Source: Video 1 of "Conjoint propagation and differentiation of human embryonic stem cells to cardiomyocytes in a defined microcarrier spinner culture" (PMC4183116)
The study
The authors grow human embryonic stem cells and direct them towards heart muscle cells with two small molecules acting on Wnt signalling, comparing flat monolayer culture with several cultures on microcarrier beads.

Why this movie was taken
It documents the conventional monolayer control, without microcarriers. HES3 cells on a laminin-coated plate received 12 µM CHIR99021 (used to enhance Wnt signalling) at day 0 and 5 µM IWP2 (an inhibitor of Wnt production) at day 3, in RPMI/B27 medium without insulin; insulin was included from day 11. The culture is filmed at day 20 of differentiation. Single panel, transmitted light (the methods mention phase contrast for daily viewing; the mode for this file is not stated), no fluorescent marker. No clock or scale bar is visible in the frames supplied; the frame interval is not stated. About half of the 306 frames are duplicates.

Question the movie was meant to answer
What does the treated monolayer look like at day 20, and does any part of it move, where, and with what pattern in time?

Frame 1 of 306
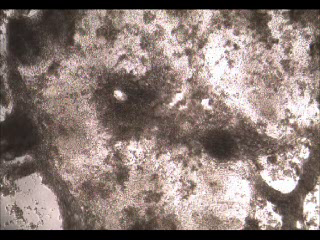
By day 20 the HES3 culture is not an even sheet: its cells are piled into thick, light-blocking ridges and nodules joined by thinner layers, and are missing from some patches, leaving nearly bare plate with scattered debris beside a smooth-edged band of tissue. Such smooth, concave margins suggest tissue under tension, but one still frame cannot prove it, nor show whether the bare patches come from retraction, detachment or cell loss. Contrast here comes only from how much light the cells absorb and scatter, so darkness reports thickness, not cell identity.

The treatment imitates embryonic heart induction. In other work, CHIR99021 inhibits GSK3, stabilising β-catenin and pushing pluripotent cells toward mesoderm; IWP2 then blocks Porcupine, so cells stop secreting Wnt and cardiac mesoderm can go on to form cardiomyocytes [PMC6831300]. Such cells typically beat spontaneously: membrane depolarisation admits calcium, the sarcoplasmic reticulum releases more, and myosin pulls on actin in the sarcomeres. Gap junctions pass the depolarisation on, so connected cells contract together.

The movie therefore tests function. Rhythmic, recoverable shortening would point to working cardiomyocytes, and its spread would show which regions are mechanically or electrically joined. The dense strand linking the central nodules to the arch around a gap is a plausible place to look, but non-muscle cells could build it too, and no contraction can be judged yet.

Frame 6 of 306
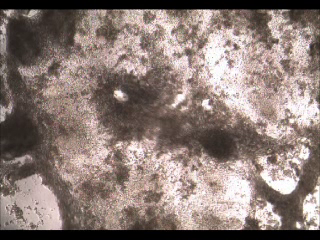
The strand joining the two central nodules shortens abruptly, the first sign that this tissue generates force. After almost no change through frame 3, by frame 4 the compact nodule is drawn slightly toward its larger neighbour and its round outline starts to turn angular on that side. Meanwhile the small gaps in and beside the larger nodule shift slightly the other way. The tissue between them darkens by roughly a sixth, as expected if it bunches and thickens, though its smeared texture may partly be motion or compression blur.

The edges take part too. The ridge begins to advance into the bare patch, and the floor of the arched gap drops a little, away from the compact nodule. These shifts go in different directions while the thin sheet and the debris on the bare patch stay put, so this is not stage drift, and the strand is not simply towing the arch toward itself.

Cells crawling or remodelling their matrix would probably act too gradually for such a jump. A synchronous cardiomyocyte twitch, with calcium-triggered sarcomere shortening, fits better. Frames 4–6 are essentially one repeated image, so the apparent hold says nothing about the muscle; recovery and repetition remain the test of beating.

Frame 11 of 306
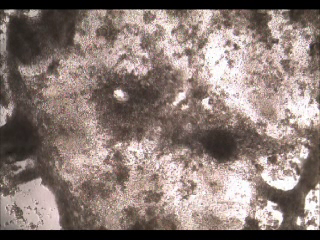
The central strand reaches its shortest state at frames 7–9 and then relaxes, while the tissue at its edges continues the beat. At frame 7 the bridge between the nodules is at its darkest and the compact nodule fully angular; by frames 10–11 the bridge regains its grainy texture and most of its brightness, and the nodule slides back toward the arch. This fast recovery is what cardiomyocytes should show as calcium is pumped back into the sarcoplasmic reticulum and cross-bridges let go, and it makes slow, irreversible matrix remodelling unlikely.

The ridge, which began moving together with the strand, keeps advancing into the bare patch and is farthest in at frames 10–11, when the strand is already slackening; the neighbouring slit widens. A large dark mass farther along the same side of the field shifts as well. The arch floor stays low through frame 9, then lifts toward the nodule, a little by frame 10 and clearly by frame 11. The directions differ and the thin sheet is still, so this is not stage drift.

The later peaks could reflect slow conduction across thin or non-muscle tissue, or separate pacemakers; some of the movement may be passive pulling. Repeated beats would be needed to tell.

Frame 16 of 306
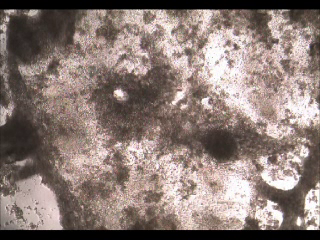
The ridge now relaxes, while the arch stays raised. By frame 13 the band between the slit and the bare patch has moved a little over halfway back, reopening much of the patch and narrowing the slit. This reverses its earlier displacement, so the edge movement was a recoverable pull, as a muscle twitch would be, rather than lasting retraction. Centrally, the compact nodule loses its angular side and rounds up, while the small gaps beside the larger nodule move the other way, so the strand between them lengthens. The arch has not begun to return: its floor is at its highest at frame 13, when the strand is nearly slack.

Besides calcium removal, stretched neighbouring cells, matrix and titin springs inside sarcomeres probably help restore length.

Frames 13 to 16 are essentially one repeated image, so their stillness is not evidence of a resting pause; the ridge and the arch are both still displaced. Relaxation is therefore regional, with the strand first, the ridge part-way and the arch last. A second twitch in the same order would establish rhythm.

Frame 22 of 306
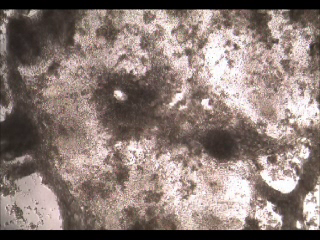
The first beat finishes in the edge tissue, and the larger nodule appears to begin the next one. The ridge completes its retreat by frames 17–19, reopening the bare patch. The arch floor falls steadily away from the compact nodule from frame 17 to 22, deepening the gap and turning its rounded floor into a blunt point above the thick stem. The arch therefore recovers last.

Late recoil of stretched tissue could explain the fall. The pointed floor, centred where the stem joins, could also mean that cells in the stem are shortening and pulling on the rim; the outline alone cannot separate the two.

Between frames 19 and 22 the larger nodule darkens along its lower side and its flank facing the strand is drawn toward its core, while the bridge has not darkened and the compact nodule barely moves. The ridge starts to edge forward again and the dark mass beyond it shifts. Frame 1, just before the first twitch of the strand, shows the larger nodule in this same position. This is probably the early phase of a second contraction, starting in or near the larger nodule, although the shifts are small and could be exaggerated by compression texture.

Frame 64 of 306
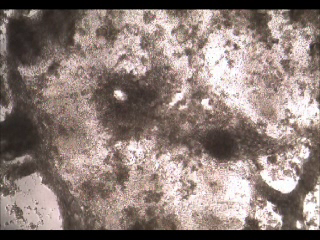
The tissue is beating: the same sequence repeats twice and returns to nearly the same shape. The strand begins to shorten at frames 25 and 45, after frame 4, so the period is about 20 frames; the missing frame interval prevents a rate in beats per minute. The compact nodule is fully angular by frames 27 and 48. The ridge is farthest into the bare patch at about frames 30 and 51, and the arch floor lifts by 31 and 53, then falls back by 40–43 and 61–64.

The larger nodule leads again. At frames 43 and 64 its flank is already drawn toward its core while the bridge is not yet dark, as at frame 22. Repetition supports an early contraction there and makes the larger nodule a candidate for the pacemaking side, though a first visible movement need not mark the first electrical event: in other stem-cell-derived sheets, contraction started at several sites although excitation spread from one region [PMC7511828].

The similar delay to the arch suggests coupling, perhaps through poorly conducting tissue. Independent pacemakers would probably drift apart, but three beats cannot exclude them. The arch floor is lowest while the strand is shortest and lifts as the strand relaxes, so towing by the strand is a weak explanation. Little lasting change accompanies these beats.

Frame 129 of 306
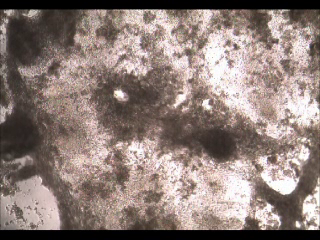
The tissue keeps a steady beat through four more cycles. The central strand begins to shorten at frames 66, 87, 106 and 126, about 20 frames apart. In the third of these it is short at 108–110, with the compact nodule angular and the bridge to its neighbour dark, recovers to a rounded nodule by about frame 120, and is short once more at frame 129. Before each darkening of the bridge, the larger nodule's flank is drawn toward its core, as at frames 103 and 123, so it remains the first central part to move.

The arch still follows by a few frames: its floor drops slightly while the strand shortens, flattens upward by about frame 113 and has fallen back by frame 123. A lag kept this constant makes an independent arch pacemaker less likely, and favours one pacemaking region exciting the arch through slow gap-junction coupling, though voltage and calcium are unseen. In other human embryonic stem cell-derived sheets, a small group of pacemaking cells drives the rest through gap junctions [PMC5339708].

The ridge is again advancing while the strand is short and peaks as it relaxes, so these contractions overlap. The shape at frame 123 closely resembles frame 64, without visible fatigue or lasting remodelling.

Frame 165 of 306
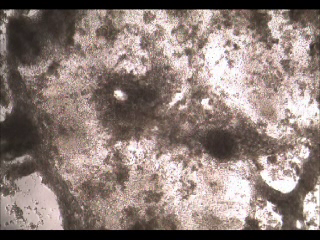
The tissue completes another full beat, with rhythm and shape essentially unchanged. The larger nodule's flank is drawn inward at frame 147 and the strand begins to shorten at frame 149, 23 frames after its previous start at 126. That is slightly longer than the other intervals, but repeated frames make single intervals uncertain by two or three frames, so the pacemaking activity remains regular.

Shortening is quicker than recovery. Within about three frames the strand darkens and the compact nodule becomes angular, with the ridge far into the bare patch by 151–153. The nodule then recovers quickly at first, by 154–156, and more slowly until 161–165. In other stem-cell-derived sheets relaxation also has a fast and a slow phase [PMC7511828]; calcium removal and passive springs probably both contribute here.

The arch floor starts to lift by 151–154, is highest at 156–158 and has nearly returned by 165, again after the strand, supporting delayed excitation through coupled cells. The thinner, grainy sheet farther from these structures barely moves, perhaps because it holds fewer cardiomyocytes, though stiff or poorly attached muscle could look equally quiet. By frame 165 the larger nodule is already drawn in for the next beat, and the outlines show no clear remodelling or loss of contractility.

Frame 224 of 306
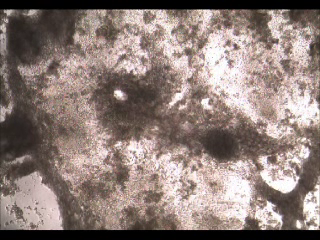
The beating tissue keeps its central rhythm, so its cells are still contracting and recovering regularly, presumably with each calcium cycle. The strand begins shortening at frames 168, 187 and 205, each time just after the larger nodule's flank is drawn inward. In the last of these the compact nodule is angular by 209, 80 frames after its contracted state at frame 129, which is four beats of about 20 frames with none skipped.

The order of strand and arch is preserved. The nodule stays angular until about frame 213, softens at 214 and is nearly round by about 219. The arch floor drops further as the strand shortens, lifts by 214, is highest at about 216–219 and has fallen back by 224. Towing should have drawn the floor toward the nodule, not away from it, so the arch probably contains or connects to its own contractile cells, excited late through poorly coupled tissue, although pulling from beyond the field and elastic recoil cannot be excluded.

One region slips. The large dark mass beyond the ridge, which at frames 22 and 165 shifted before the strand darkened, has hardly moved at frames 204 and 224, at the matching point of the beat. It may have a separate, slightly slower pacemaker or a changing conduction delay. The central outlines otherwise match those at frame 165, without detachment or visible weakening.

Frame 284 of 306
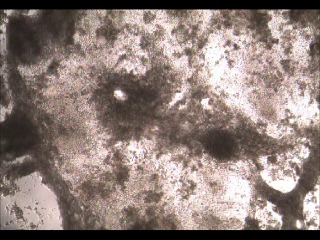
The cardiomyocyte-like tissue keeps beating at the same pace: the central strand starts to shorten at about frames 227, 246 and 266, three more beats of about 20 frames. In the last, the compact nodule is angular by 268, is still drawn out at 271 and is nearly round by 279, so activation is still quicker than recovery. At frame 284 the larger nodule's flank is drawn inward again, announcing the next beat.

The arch keeps its place in the cycle. Its floor is lowest at 268, still fairly low through 273, raised from 274 to 280, and almost back by 284. The lift lags the strand's shortening by roughly a third of a cycle, which seems long for so short a path through well-coupled muscle. The signal may cross sparse or non-muscle cells, which lengthen conduction delays in models of cardiac strands [PMC5081362], or the arch may have a slower pacemaker entrained by the strand; voltage or calcium imaging would be needed to tell.

The dark mass beyond the ridge stays out of step with its early timing. It shifts after the strand has shortened, most clearly at 274–276, and is still at frame 284. The shape nearly matches frame 224, with no detachment or weakening.

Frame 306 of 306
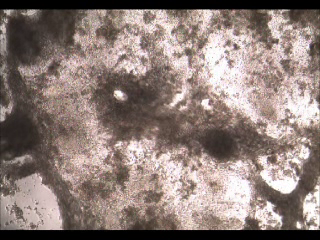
The tissue completes one more beat and begins the next as the recording ends. The strand starts to shorten at frame 286, 20 frames after its onset at 266. By 289 it has pulled the compact nodule angular, while the ridge moves into the bare patch; the nodule is still slightly drawn out at 294 and round by 299. The arch floor is lowest at 289, raised at about 296–299 and almost down again by 305. The larger nodule's flank is drawn inward at 305 and the strand smears and darkens at 306, with the arch floor still falling, the same order as before.

The treated monolayer therefore contains a regular, regionally organised beat: larger nodule first, then the strand, the ridge overlapping it and peaking later, and the arch floor lifting last, with a relaxed shape little changed throughout. This fits repeated calcium-driven sarcomere shortening from a stable pacemaking source, probably with slow or indirect coupling to the arch. The dark mass beyond the ridge is the exception: here it peaks at about 294–296, later relative to the strand than in the first beats. Much of the thinner sheet barely moves, so visible contraction is patchy. Without markers, the movie cannot give cardiomyocyte purity, subtype or the conduction route.

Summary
The treated HES3 monolayer has become patchy tissue that beats spontaneously. In other stem-cell-derived cardiomyocytes, depolarisation admits calcium, sarcomeres shorten, and calcium removal lets them relax; these movements fit that cycle, though voltage and calcium are unseen. In each beat the larger central nodule's flank is first drawn toward its core (frames 1, 22, 43, 64, 284, 305). The strand between the nodules then shortens abruptly, starting at about frames 4, 25, 45, 66, 87, 106, 126, 149, 168, 187, 205, 227, 246, 266 and 286, and again at 306. It pulls the compact nodule angular, then recovers quickly at first and slowly afterwards. The ridge by the bare patch advances during this and peaks as the strand relaxes. The arch floor drops slightly while the strand shortens and lifts later, for example by 11, 31 and 274–279.

The ridge makes 15 advances, about 20 frames apart (roughly 18–22), none skipped. It returns to almost the same position each time, and frames 1, 64 and 224, taken just before a strand contraction, nearly match. The tissue therefore recovers its shape after each beat, without visible weakening or detachment.

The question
At day 20 the culture is uneven: dense nodules and ridges joined by thinner layers, with nearly bare patches (frame 1). Parts of it clearly move: the larger nodule, strand and compact nodule, the ridge beside the bare patch, the arch, and a large dark mass beyond the ridge. The first four regions and the arch repeat about every 20 frames in a fixed order: larger nodule, then strand with compact nodule, ridge overlapping them, arch lift last (throughout, for example 43–61, 204–224, 264–284, 284–306). The dark mass keeps nearly the same rate but slips later. Much of the thinner sheet barely moves.

The movie answers clearly what moves and in what pattern, but only partly as a whole. It lacks a time scale for beats per minute, markers for cardiomyocyte identity or purity, and an untreated control. Repeated frames leave only about eight distinct images per beat, so delays shorter than two or three frames cannot be ordered, and apparent pauses such as frames 13–16 are not rests.

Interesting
1. The arch floor's lift lags the strand by roughly a third of a cycle, steadily. Slow conduction through sparse or non-muscle cells, which lengthen delays in models [PMC5081362], or an entrained local pacemaker could explain this. The floor moves away from the compact nodule while the strand is short, so simple towing is unlikely, but a pull from tissue beyond the field or elastic recoil remains possible. The delay is fairly certain, its cause is not. Calcium or voltage imaging, then cutting the connecting tissue or blocking gap junctions, would separate these.

2. The dark mass beyond the ridge does not stay locked to the strand. At frame 22 it shifts before the strand darkens; at 204, 224 and 284 it has hardly moved at that point and peaks later, a slip of about a tenth to a fifth of a cycle over 15 beats. A slightly slower, weakly coupled pacemaker or a lengthening conduction delay could do this. The slip is fairly clear, its cause a guess. A longer recording would show whether it keeps drifting or settles.

3. The ridge's advance into the bare patch is no faster than its return, unlike the strand's quick shortening. The ridge may be partly towed by muscle outside the field, so which phase is active is unclear. Confidence is low because repeated frames distort speed. Faster imaging with traction-force measurement and local calcium would show where force arises.

4. Visible beating is concentrated in thick structures. Cardiomyocytes may cluster there, or contraction may help gather tissue into strands; alternatively, firm attachment hides contraction in the sheet. The pattern is clear in this field, its cause a guess. Troponin staining of the same field, and earlier filming with and without blebbistatin, would test this.

